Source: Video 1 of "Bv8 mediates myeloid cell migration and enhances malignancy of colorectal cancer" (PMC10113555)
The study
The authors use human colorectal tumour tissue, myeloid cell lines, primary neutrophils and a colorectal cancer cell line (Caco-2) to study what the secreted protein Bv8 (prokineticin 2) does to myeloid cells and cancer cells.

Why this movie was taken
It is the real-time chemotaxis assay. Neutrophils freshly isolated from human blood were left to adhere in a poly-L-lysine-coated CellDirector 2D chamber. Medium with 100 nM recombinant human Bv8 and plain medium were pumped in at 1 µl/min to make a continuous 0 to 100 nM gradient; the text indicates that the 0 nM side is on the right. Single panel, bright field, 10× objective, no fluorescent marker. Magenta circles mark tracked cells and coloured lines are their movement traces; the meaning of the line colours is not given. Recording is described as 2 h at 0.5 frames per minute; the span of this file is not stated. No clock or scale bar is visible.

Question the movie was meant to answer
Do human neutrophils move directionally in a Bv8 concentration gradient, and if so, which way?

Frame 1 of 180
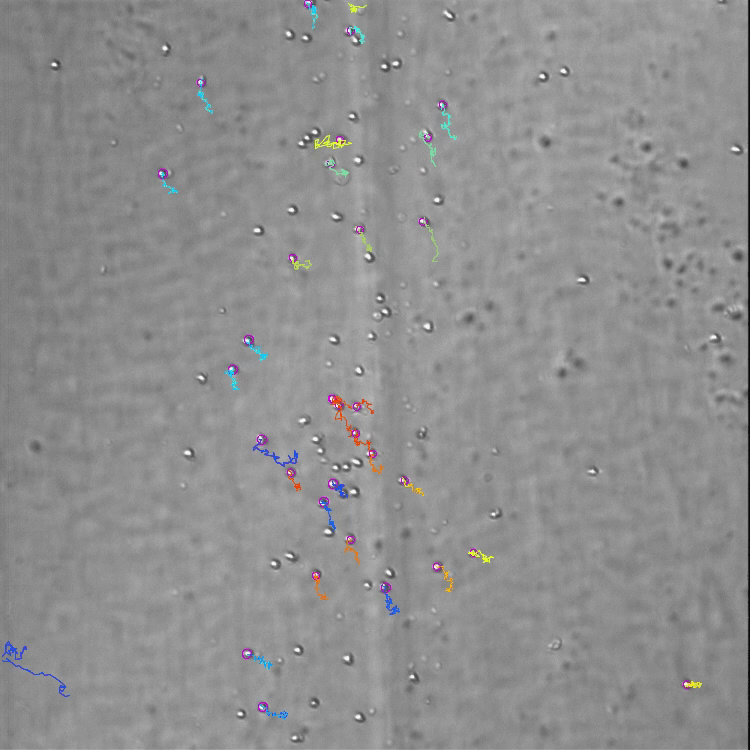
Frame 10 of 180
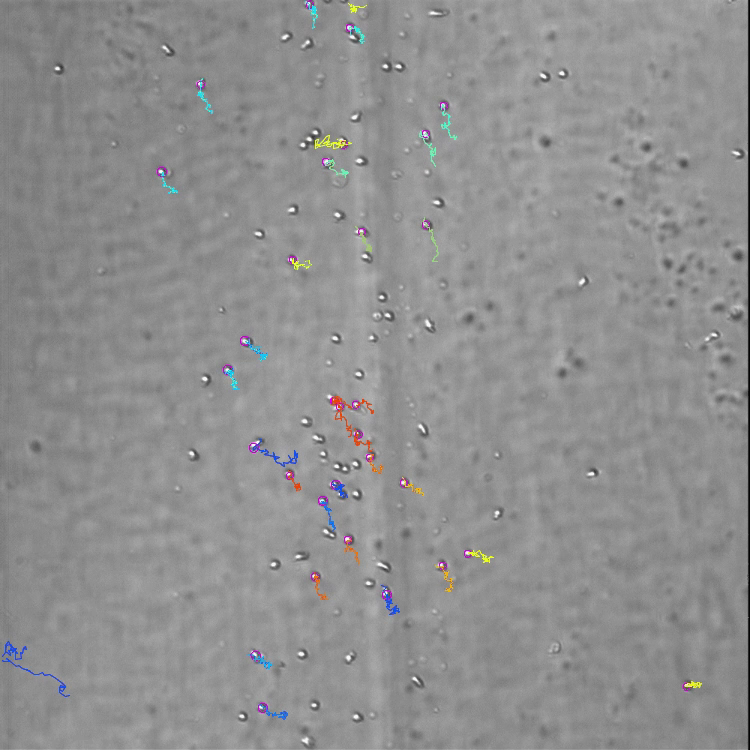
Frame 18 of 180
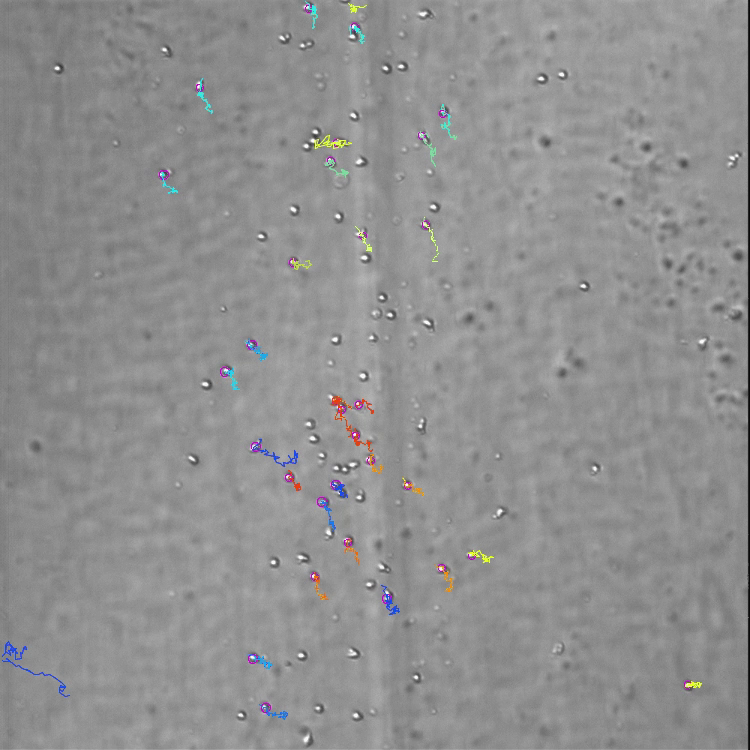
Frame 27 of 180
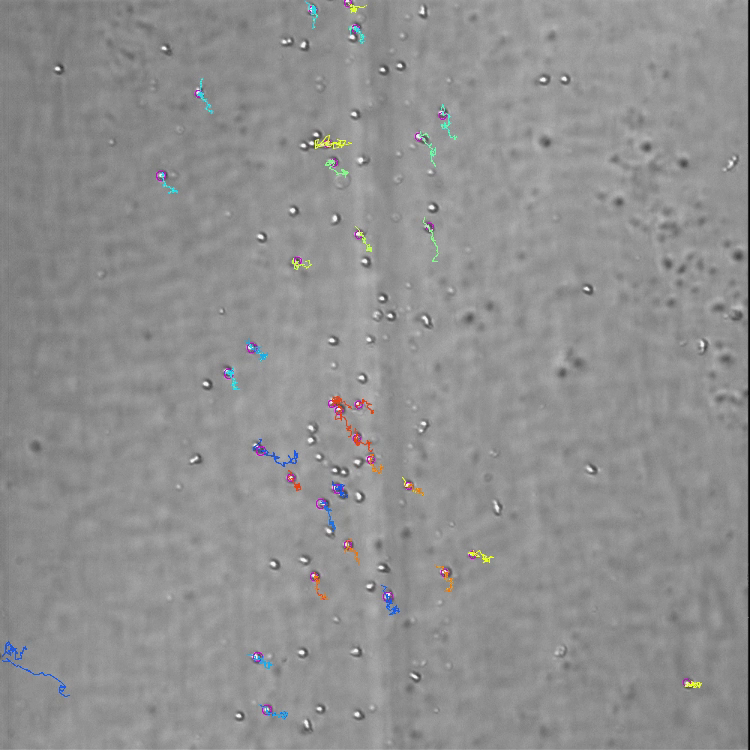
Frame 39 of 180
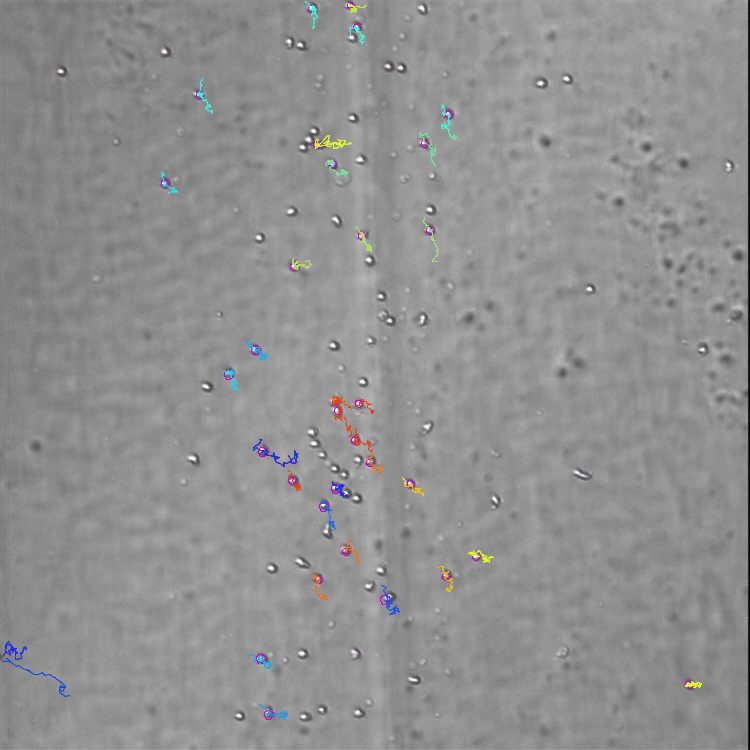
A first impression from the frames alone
The uniform shift away from Bv8 appears only in the circled cells; uncircled cells and specks do not separate it from passive drift. Seen: all 31 cells circled at frame 1 end nearer the Bv8-free side (about 1.2 diameters on average). By contrast, 34 followable uncircled compact cells shift only about 0.3 diameter (19 that way, 8 the other), and 20 specks shift about 0.6. Out-of-focus background spots stay fixed, so stage drift is unlikely. Known: a directional claim needs unbiased tracking and drift subtraction. Inference: either the circled set is a truly responsive subpopulation, or tracking choice plus an oblique weak flow produces much of the apparent fugetaxis.

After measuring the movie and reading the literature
Marked cells overstate movement away from Bv8
In one neutrophil movie all 21 marked cells that could be followed throughout move away from Bv8, but only 47 of 68 unmarked cells do, by a much smaller amount, and cells and specks alike slide mainly across the gradient, so the marked tracks look like a favourable selection and the movie alone cannot show whether Bv8 repels the cells.

The movie asks whether human neutrophils steer in a Bv8 gradient. What cannot be tested comes first: there is no Bv8-free, uniform or swapped-gradient movie, no beads, and no stated rule for which cells were circled. Only one recording was examined.

What is seen is clear. All 21 circled cells followable throughout move right, away from Bv8, by 12.1 px on average, and all 21 also move down by 19.7 px. Of 68 uncircled cells, 47 move right, by a mean 1.9 px with a confidence interval that includes zero, and 58 move down. The contrast remains at the same position across the chamber. The first reader's observation therefore holds, softened from 'only' to 'far stronger' in circled cells.

The biggest shared motion runs across the stated gradient. Specks follow it: 34 of 35 long specks go down. That flow-based chambers push neutrophils along the channel is known (PMC7158383), but the flow axis here is undocumented.

The rightward part is less certain. Short speck tracks included, specks drift right by 6 to 8 px; long specks alone drift 2.0 to 5.4 px, and four of five settings include zero. All cells together do not differ from specks in any setting, yet 45 to 59 of 89 cells remain right of the speck mean depending on settings. Uncircled cells also lean right (p=0.002). These results neither establish nor dismiss a weak Bv8 effect.

The selection evidence is stronger. Twenty-one cells drawn at random from the 89 would all go right with probability 0.0014. Uncircled cells have no lasting rightward tendency between halves of the movie (rho -0.02), while circled cells have a negative one (-0.60). When I deliberately picked uncircled cells by total rightward shift, 25 cells gave -0.61. Choosing tracks by outcome thus reproduces the circled pattern. It does not prove it: those 25 cells also moved right and were left uncircled, and circled cells exceed specks in every setting.

The paper reports 76% of 216 cells moving to low Bv8, and 68 of 89 here is also 76%. The published count may thus be broader than the circles. Supplemental Figure 2, which plots this experiment, could not be opened; its legend was read.

My conclusion is limited to this movie: its circles overstate directional uniformity, probably through selection (about 60%), and the movie cannot separate a weak Bv8 effect from drift. A genuinely repelled minority remains possible (12%). Tracking every cell with beads, without Bv8 and with the gradient swapped would decide.

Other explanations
1. Weak real Bv8 repulsion of many neutrophils, plus flow, with the overlay picking the clearest: about 25%. For: 68/89 right, 47/68 among uncircled; speck dx is weak. Against: cells do not differ from specks in dx in any setting; mean uncircled dx CI includes 0; second-half mean is -0.1 px; no control.
2. A truly responsive subpopulation was circled: about 12%. For: dx and dy differ from neighbours, and circled exceed specks. Against: no persistent rightward tendency per cell; selecting uncircled cells on outcome gives the same anticorrelation.
3. Stage drift with optics-fixed background: about 3%. Against: seam steady in x, increments not synchronous.
4. A tracking artefact of mine (rings for circled, brightness for uncircled): small; the printed traces agree with the ring tracks.

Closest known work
PMC7158383 (opened), nearest: flow-based chambers push neutrophils along the channel, perpendicular to the gradient. Same: the flow confound. Differs: no Bv8 and no comparison of marked with unmarked cells.
PMC7231302 (opened): flow over cells can alter chemotaxis assays; cites Walker 2005 and a 2008 Lab Chip flow study (neither opened). Differs: Jurkat cells, flow-free device.
PMC3444504 (opened): low-shear flow-based gradient chamber. Differs: stem cells.
PMC10113555 (opened): source, 76% of 216 toward low Bv8.
What is left as new: only the audit of this one movie. Searches found no other Bv8 neutrophil-repulsion report, though most hits were not opened.

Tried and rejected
Stage drift in x: rejected by the seam; in y unlikely. Seam tilt as the whole x shift: rejected, about 2 degrees. Location bias of circles: rejected at equal x. First two speck detectors picked up background texture and were dropped for a time-median-subtracted one, which sees only moving specks. All-cell pass contaminated by the image border replaced by a check. My earlier statement that no rightward excess is left after drift subtraction (46/89) was withdrawn: it ranges from 45 to 59 of 89 with detector settings.

